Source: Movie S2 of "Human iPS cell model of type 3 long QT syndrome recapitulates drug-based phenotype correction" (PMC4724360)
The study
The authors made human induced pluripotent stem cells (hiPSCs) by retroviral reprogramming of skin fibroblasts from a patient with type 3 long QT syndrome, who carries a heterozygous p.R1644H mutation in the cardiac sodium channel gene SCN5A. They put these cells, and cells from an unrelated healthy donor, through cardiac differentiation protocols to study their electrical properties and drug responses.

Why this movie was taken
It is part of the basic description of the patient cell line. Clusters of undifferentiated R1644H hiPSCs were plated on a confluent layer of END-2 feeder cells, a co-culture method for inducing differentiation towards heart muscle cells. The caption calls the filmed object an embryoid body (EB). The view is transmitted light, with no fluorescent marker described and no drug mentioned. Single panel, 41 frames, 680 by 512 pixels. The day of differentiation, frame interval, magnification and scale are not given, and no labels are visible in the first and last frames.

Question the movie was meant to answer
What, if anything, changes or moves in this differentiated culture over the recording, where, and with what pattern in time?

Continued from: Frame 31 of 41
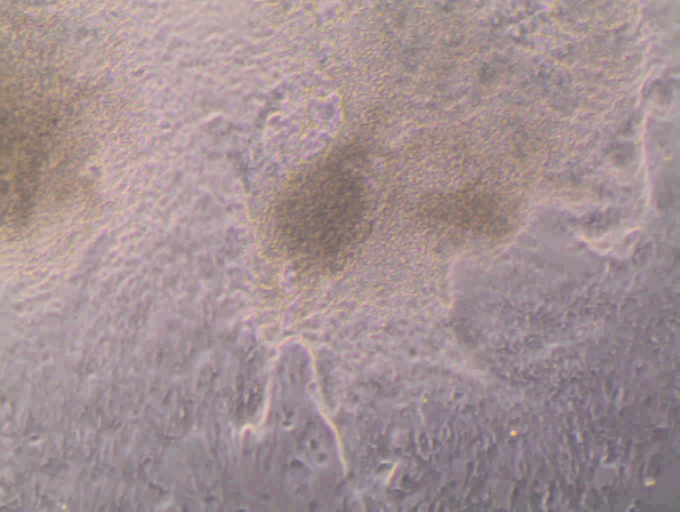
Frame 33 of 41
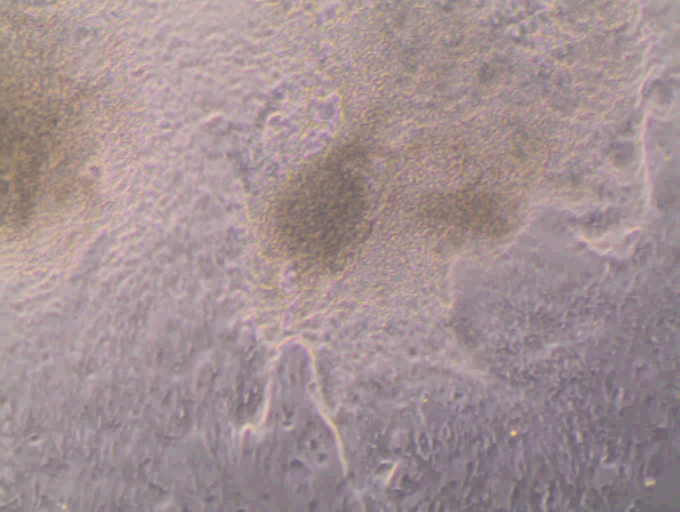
The central mound has come back to rest after its second contraction, or so close that any remaining re-lengthening is hidden by flicker. Its core keeps the slanting shape and grainy texture it had regained, and the neck beside the cyst-like area no longer moves. The fold below and the feeder-like cells also hold position. The first beat had likewise settled by seven intervals after onset (frame 12), so both twitches now run from rest to rest on the same schedule at this frame spacing.

This full recovery means that little or no visible shortening carries over between beats, so calcium is probably being cleared well enough for the myofilaments to relax, although it isn't measured. The mound is probably in diastole again. If the 21-interval spacing is regular, the next contraction would fall around frame 47, after the recording ends. The remaining frames can therefore expose an early, irregular beat but cannot confirm a steady rhythm.

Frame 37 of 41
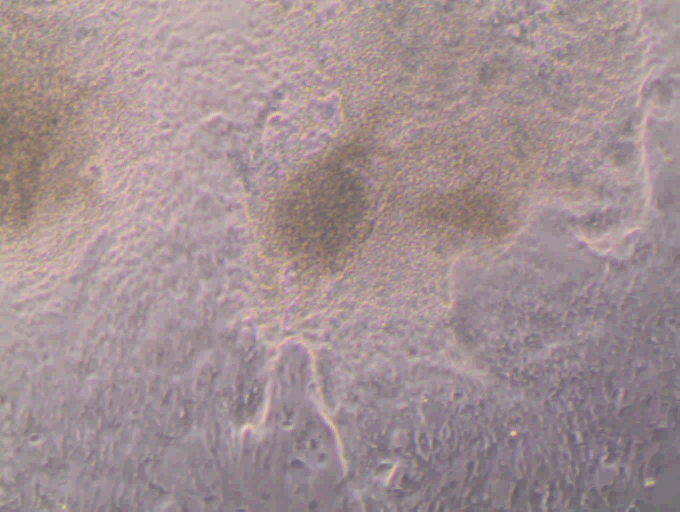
The central mound stays relaxed through these frames, with no early or partial contraction after its second beat. Its slanting core, the margin facing the neighbouring patch and the neck beside the cyst-like area all hold position, and its grain varies only within flicker. The mound is now 11 intervals past its second onset, and it was equally quiet at this stage after the first beat (around frame 16), so nothing here departs from the earlier cycle.

The pacemaker cells are probably drifting back toward threshold, as expected in diastole, though voltage isn't measured. The absence of a visible aftercontraction fits orderly calcium removal, but it can't exclude small afterdepolarizations in these R1644H cells. The elongated, feeder-like cells between the large dense mass and the fold also keep their shapes and positions, with no sign of a separate contracting focus there.

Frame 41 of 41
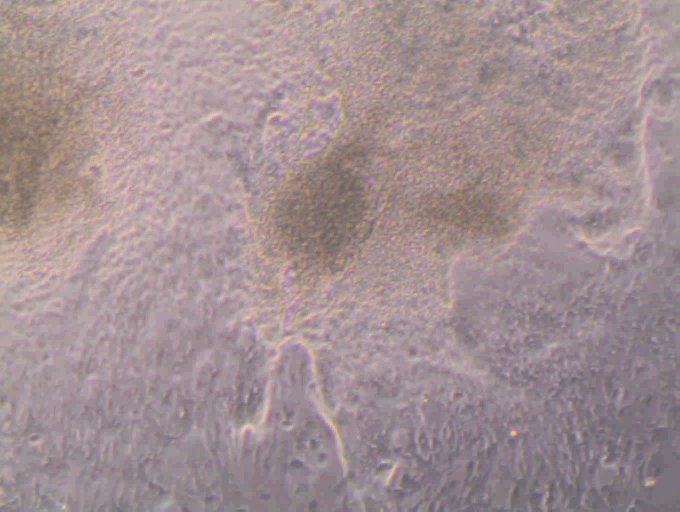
The central mound remains relaxed to the end of the recording, with its slanting core, margins and neck beside the cyst-like area in their resting positions. It is now 15 intervals past its second onset and was equally quiet at that stage of the first cycle (frame 20), so no early beat or visible aftercontraction has appeared. The far sheet is at rest too, as are the feeder-like cells and the other dense tissue.

The movie therefore shows two matching rounds of contraction about 21 intervals apart. In each, the far sheet shortens first (frames 4 and 25) and the central mound follows one interval later (frames 5 and 26) with a larger, longer twitch that tugs on the tissue around it. The best explanation is that some R1644H hiPSCs became spontaneously active cardiomyocytes in at least two regions sharing one electrical drive, with pacemaker cells now probably depolarizing toward another beat. One complete cycle cannot establish regularity, and contraction without a time scale, voltage recording or control cannot show whether late sodium current prolongs repolarization.

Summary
At least two regions of the differentiated patient culture behave as heart muscle. The far end of the outgrowth sheet, beyond the neighbouring dense patch, shortens abruptly at frame 4, is half relaxed by frame 6 and is nearly at rest by frame 8. The central mound follows one interval later: it shortens at frame 5, nears its peak at frame 6, holds at frame 7, begins relaxing at frame 8 and is close to rest by frames 10–12. After a long pause the same sequence repeats, with the far sheet at frame 25 and the mound at frame 26. The mound begins relaxing at frame 29, settles by about frame 33, and everything stays relaxed to frame 41.

The likely mechanism is spontaneous depolarization of pacemaker-like cells, with gap junctions passing the impulse on and calcium entry and release driving myofilaments to shorten. Calcium removal, cross-bridge detachment and recoil of stretched attachments would restore length. These steps are known from other cardiomyocytes; voltage and calcium weren't measured here. The large dense mass shows no movement, and the neighbouring patch is only tugged, so working muscle appears patchy in this mixed culture.

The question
The movie answers the question clearly for what moves and where, and partly for its pattern in time. The central mound contracts twice and returns to its resting shape each time: compare rest in frames 1, 20 and 41 with the rounded, denser core at peak in frames 7 and 28, still visible as relaxation begins in frames 8 and 29. The far sheet also contracts twice, one interval ahead. Onsets in both regions are about 21 intervals apart. In the mound, each beat has fast shortening, a brief hold and slower relaxation. This strongly supports spontaneously beating cardiomyocytes. Two beats cannot establish regularity, and without a frame interval there is no rate. The movie doesn't test cell identity by marker, prolonged repolarization or late sodium current.

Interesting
First, the far sheet leads the mound by one interval in both beats. A shared drive is the likeliest reading: an impulse spreading from in or near the far sheet, or a pacemaker elsewhere that reaches both. Confidence in the order is high and in electrical coupling moderate, since two beats could keep step by chance. Voltage-dye mapping, and cutting the tissue between them, would test this.

Second, the mound pulls on its surroundings. The border of the cyst-like area, the tip of the fold below and the near side of the neighbouring patch move toward it and recover, while the large dense mass and distant feeder-like cells stay still. I'm fairly sure of the movement, but not that it is all passive. Displacement mapping with calcium imaging and troponin staining would separate active from pulled tissue.

Third, within the mound the flank away from the neighbouring patch moves first in both beats, and the margin facing the patch and the neck follow. The impulse may enter from that side, but uneven anchoring could give the same order, and in other cardiomyocyte sheets contraction order need not match excitation order (PMC7511828), so confidence is low. The far sheet's twitch is also shorter, lasting about 2.6 intervals at half height against 3.7 in the mound. Load, tissue thickness or cell type could explain this; high-speed optical mapping over many beats would help to tell.

